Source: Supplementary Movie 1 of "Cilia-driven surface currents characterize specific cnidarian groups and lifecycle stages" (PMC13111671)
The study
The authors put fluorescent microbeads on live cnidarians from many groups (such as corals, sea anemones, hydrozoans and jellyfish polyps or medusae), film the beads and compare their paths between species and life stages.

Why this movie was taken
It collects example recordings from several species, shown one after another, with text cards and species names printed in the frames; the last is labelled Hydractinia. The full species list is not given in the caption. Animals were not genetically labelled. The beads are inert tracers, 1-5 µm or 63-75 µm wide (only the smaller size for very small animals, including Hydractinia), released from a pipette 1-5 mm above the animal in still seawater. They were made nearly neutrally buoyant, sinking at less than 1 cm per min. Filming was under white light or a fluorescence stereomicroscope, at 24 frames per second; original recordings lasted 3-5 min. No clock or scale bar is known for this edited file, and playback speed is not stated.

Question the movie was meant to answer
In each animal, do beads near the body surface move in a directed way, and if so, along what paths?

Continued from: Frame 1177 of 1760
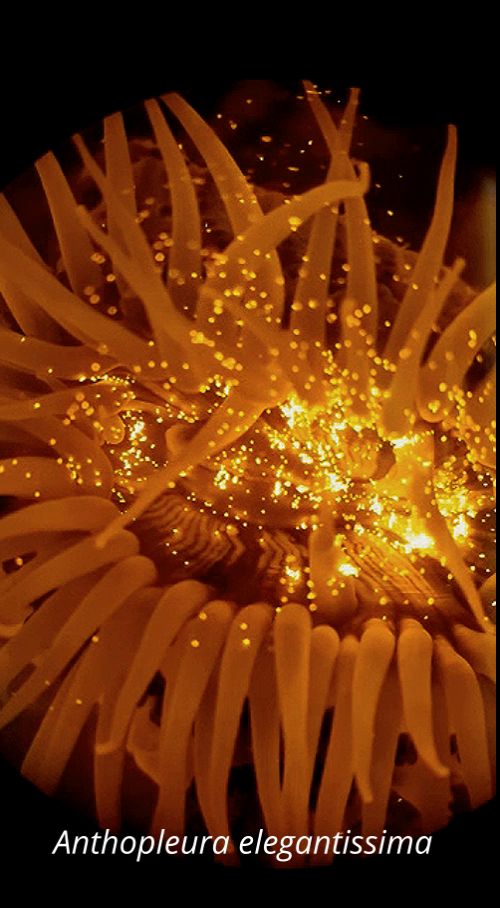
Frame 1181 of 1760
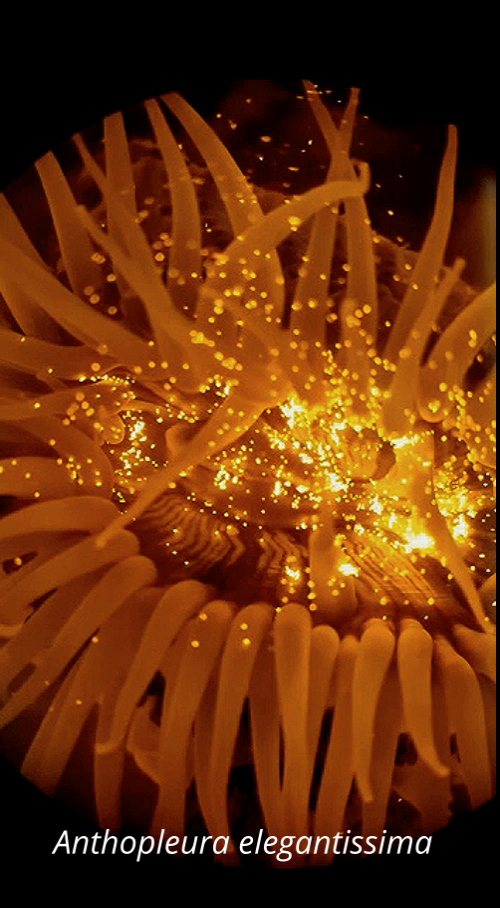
*Anthopleura*'s epidermis produces no visible bead transport over these four frames. The clumps around the mouth, the separate beads among the far-side tentacles and those in the water beyond the tentacle tips all keep essentially the same places, and no tentacle bends or twitches.

This brief stillness argues only against fast streaming or a sudden muscle contraction. The slow drift and tentacle lean of the longer interval would be too small to see here, so the pause does not mean that they stopped. It also adds little to the case against ciliary flow, because *Fungia*, which the authors count among the species with currents, looked just as still over a similarly short span. The better evidence remains the earlier, longer interval, when beads on the disc stayed put and suspended ones crossed it without spreading from the mouth or converging on it.

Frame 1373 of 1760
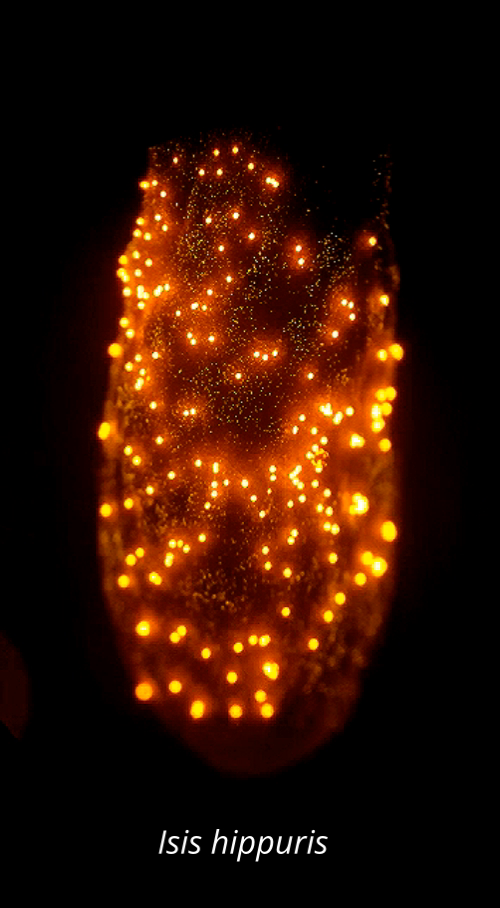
*Isis hippuris*, a bamboo coral (an octocoral), keeps its bead coat fixed: the name and scene have changed, so the new arrangement owes nothing to *Anthopleura*. This is apparently a branch piece with a rounded tip, and no feathery polyp tentacles are visible, so its polyps are probably withdrawn into the tissue between them. From its first appearance to now, single beads, pairs and clusters keep their spacing, with no cleared zone or stream along the branch. The outline also stays constant, so no muscle contraction is evident.

An epidermis without coordinated ciliary transport fits this, but mucus or adhesion could hold the beads over beating cilia. No freely drifting beads are clear in the water beside the branch, making this a weaker test of near-surface flow than *Anthopleura*'s. Withdrawn polyps also leave tentacle surfaces untested. The fine, stationary specks could be smaller beads, symbiotic algae or skeletal sclerites; I would not read them as tracers.

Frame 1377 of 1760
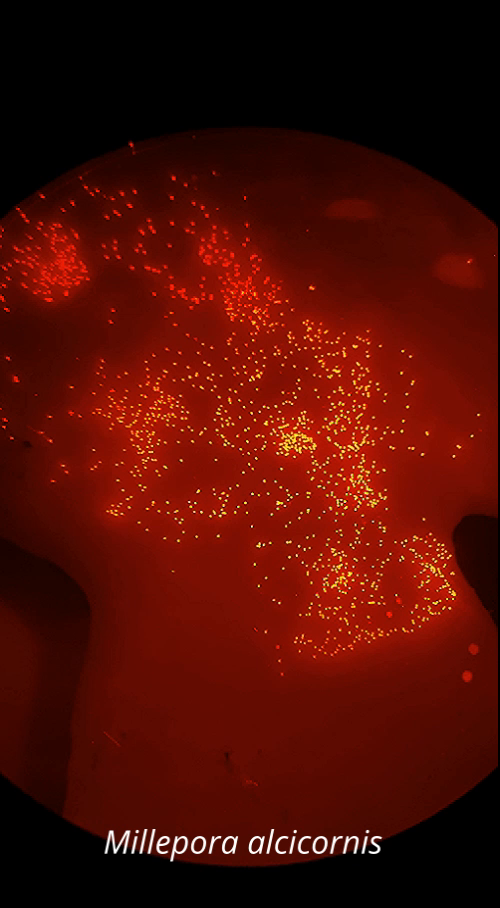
*Millepora alcicornis*, a fire coral, has replaced *Isis*, so the denser bead pattern comes from a cut. This is a hydrozoan, not a true coral: a thin epidermis covers its skeleton, and separate feeding and stinging polyps emerge from pores. No extended polyps are clear here, so they are probably withdrawn, leaving mainly the tissue between pores to be tested.

Beads form patches over the branched colony, with bare tissue between them and a fairly abrupt lower limit. Uneven release and settling on the relief could produce this as easily as flow. Nothing moves over these few frames, including the blurred beads near the gap in the colony, which are probably suspended; this rules out only fast streaming.

In *Hydra*, another hydrozoan, motile cilia beat in the gut lining while the outer epidermis lacks them. A similar arrangement could explain the absence of surface currents the authors report, but that is a guess here.

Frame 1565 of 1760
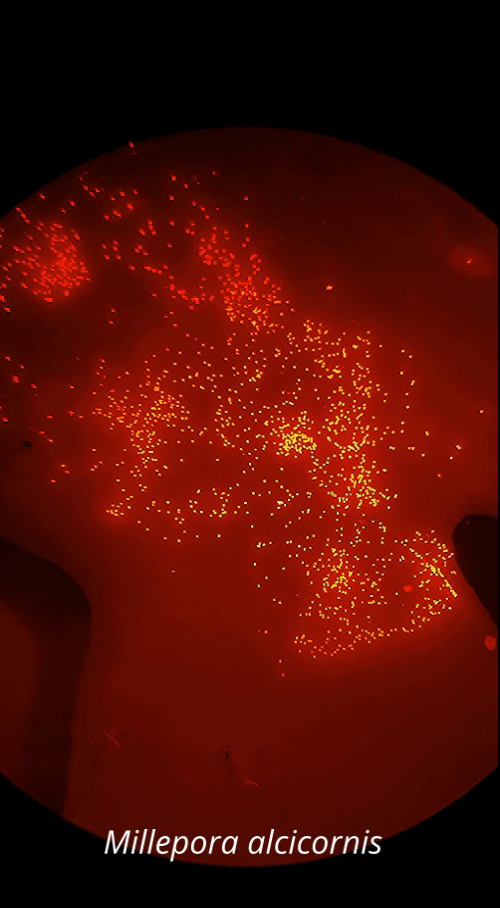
*Millepora*'s epidermis leaves its bead coat where it lies: beads in the patches and along the abrupt lower limit keep their spacing, and the bare tissue between them gains no stream. This longer view is better evidence against directed surface transport than the earlier brief stillness, although mucus or adhesion could still hold beads over beating cilia.

The water above is moving, which makes this a stronger test than *Isis*. Very blurred beads, probably high above the colony, glide diagonally inward over it, and others follow from outside. Less blurred beads near the gap creep the opposite way, outward. Slow circulation in the dish, differing with height or place, is the simplest reading, since neither group bends to follow the branches. A weak local flow near the gap cannot be excluded.

The tissue outline stays fixed and no polyps visibly emerge, so their surfaces remain untested. If the tissue between the pores makes no current, ambient flow might do most of its water renewal, though that is a guess.

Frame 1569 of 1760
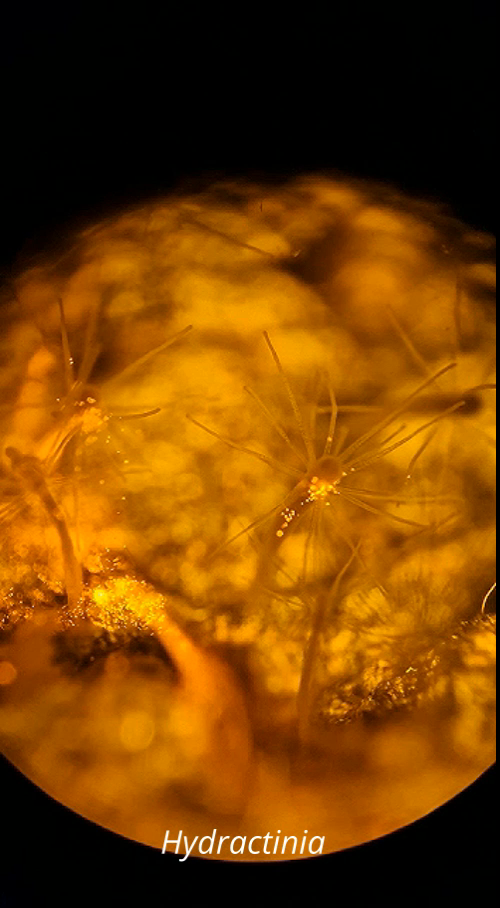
*Hydractinia*, a colonial hydroid, has replaced *Millepora* through a cut, so its bead pattern owes nothing to the fire coral. Its polyps are extended: slender stalks carry a ring of thin tentacles around a domed mouth cone, as in the colony's feeding polyps. That makes it a useful partner to *Isis* and *Millepora*, whose polyps stayed hidden, because tentacle and mouth surfaces are now exposed to the tracer.

Beads clump where the tentacles meet the mouth cone on the sharpest polyp, with a short string just beyond, while most of its tentacles are nearly bare. Inward transport could do this, but so could settling into the crown, sticking to mucus, or tentacles having bent inward earlier. Dense bright grains near the stalk bases are probably beads settled on the colony mat, perhaps mixed with debris. One view of this animal gives no direction; if the authors' claim holds, free beads near the crown should drift past without being steered along the tentacles.

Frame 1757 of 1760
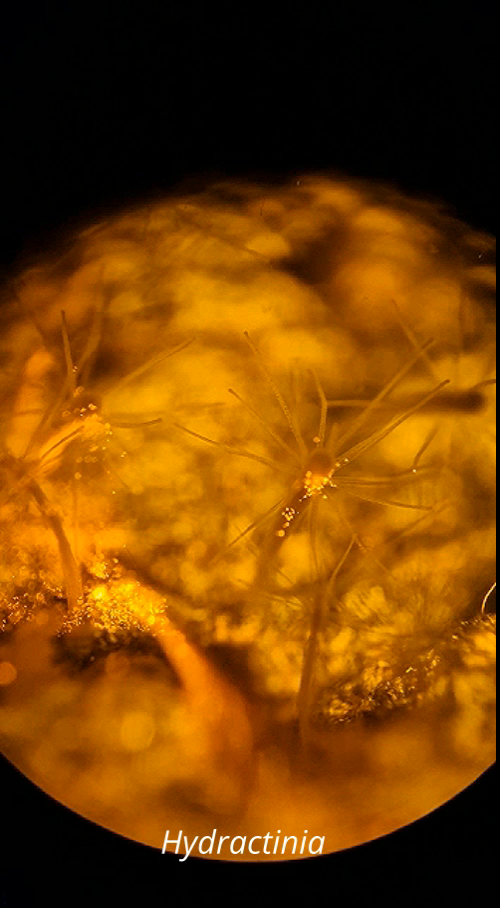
*Hydractinia*'s feeding polyp moves its tentacles, but its skin moves almost no beads. Several upper tentacles swing gradually sideways and the mouth cone leans slightly with them, without a sudden twitch, so slow contraction of epitheliomuscular cells is the likely cause. A few beads near the upper tentacle bases shift with this bending, probably carried by the tissue.

The clump beside the mouth cone and the short string beyond it largely keep their arrangement, with no stream along the tentacles and no clear swallowing. That weakens ongoing inward transport as the explanation for the clump; earlier settling followed by mucus or adhesion is simpler. Beads on the mat also mostly stay put.

A few free specks between the polyps drift slowly without clearly steering toward a crown, which fits weak bulk flow. The clip therefore supports the authors' claim, though it cannot show whether cilia are absent or merely uncoordinated. Tentacle bending might stir water locally instead, but that is a guess.

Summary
Cnidarian epidermis can move water when its cells' cilia beat in a shared direction, dragging along a thin layer that the beads trace. *Exaiptasia*'s oral disc swept beads outward in a fan and left a nearly bare zone beside the mouth (frames 109-297). *Corynactis* slowly drew them toward its mouth from several sides, while some beads higher in the water moved outward or sideways (301-493). *Fungia* carried beads outward along its septa, at a modest, steady pace (501-689). *Cassiopea*'s polyp drove a strong stream from the tapered end of its body to the tentacle-bearing edge and out beyond it, although other beads on the same skin stayed stuck (693-881).

After the second card (885), *Anthopleura* kept its clumps in place while suspended beads crossed the disc and its tentacles leaned slowly (989-1181). *Isis* was still by 1373, with its polyps apparently withdrawn. *Millepora* held its bead coat while water circulated above (1377-1565). *Hydractinia*'s feeding polyp moved its tentacles, probably by epitheliomuscular contraction, without streaming beads along them (1569-1757). These are frame numbers; real durations are unknown because playback speed is not stated.

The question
Yes for all four species in the first group, along different paths. *Exaiptasia* moves beads from the mouth region toward the tentacle bases and on along some tentacles (109-297). *Corynactis* carries them toward the mouth over the inner half of its disc (301-493). *Fungia* carries them outward along the septa, with headings that fan out as one drift would not (501-689); only one flank was seeded. *Cassiopea* streams them along the body toward the tentacle ring and away (693-881). Its fastest water lies directly beyond the body, where a passive obstacle would leave a slow wake, although some bulk flow may add to it.

*Anthopleura* (989-1181), *Millepora* (1377-1565) and *Hydractinia* (1569-1757) show no directed path along the skin, which supports the authors' grouping. Over *Anthopleura*, suspended beads share a heading, but it crosses the mouth region instead of spreading from it. *Isis* (to 1373) is weaker evidence because no free beads were clear nearby. Cilia are never visible, and mucus could hold beads over beating cilia.

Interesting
*Exaiptasia* and *Corynactis* transport beads in opposite directions across similar discs. Their ciliary polarity may differ, or beat direction may switch with feeding state. I am confident of the directions, not the cause. Staining basal bodies, and filming beads with and without food extract, would separate these.

Moving and stationary beads share one skin in two animals: *Exaiptasia*'s mouth clump stayed while the disc cleared, and *Cassiopea* kept beads fixed beside its stream. Mucus may anchor them, or ciliary activity may vary from patch to patch. I am confident of the observation and unsure of the cause, and it weakens stuck beads as evidence against cilia in the second group. High-speed imaging of cilia beneath such beads, repeated after gentle mucus removal, would help.

*Exaiptasia* and *Anthopleura*, both sea anemones, behaved differently: one cleared its disc and the other did not. *Anthopleura* may have lost coordinated beating, perhaps because waves renew its water, or its mucus may be stickier. My confidence is moderate for the contrast and low for the explanation, with one clip each. Comparing cilia by tubulin staining and high-speed video, and testing less adhesive beads on several animals, would distinguish these.

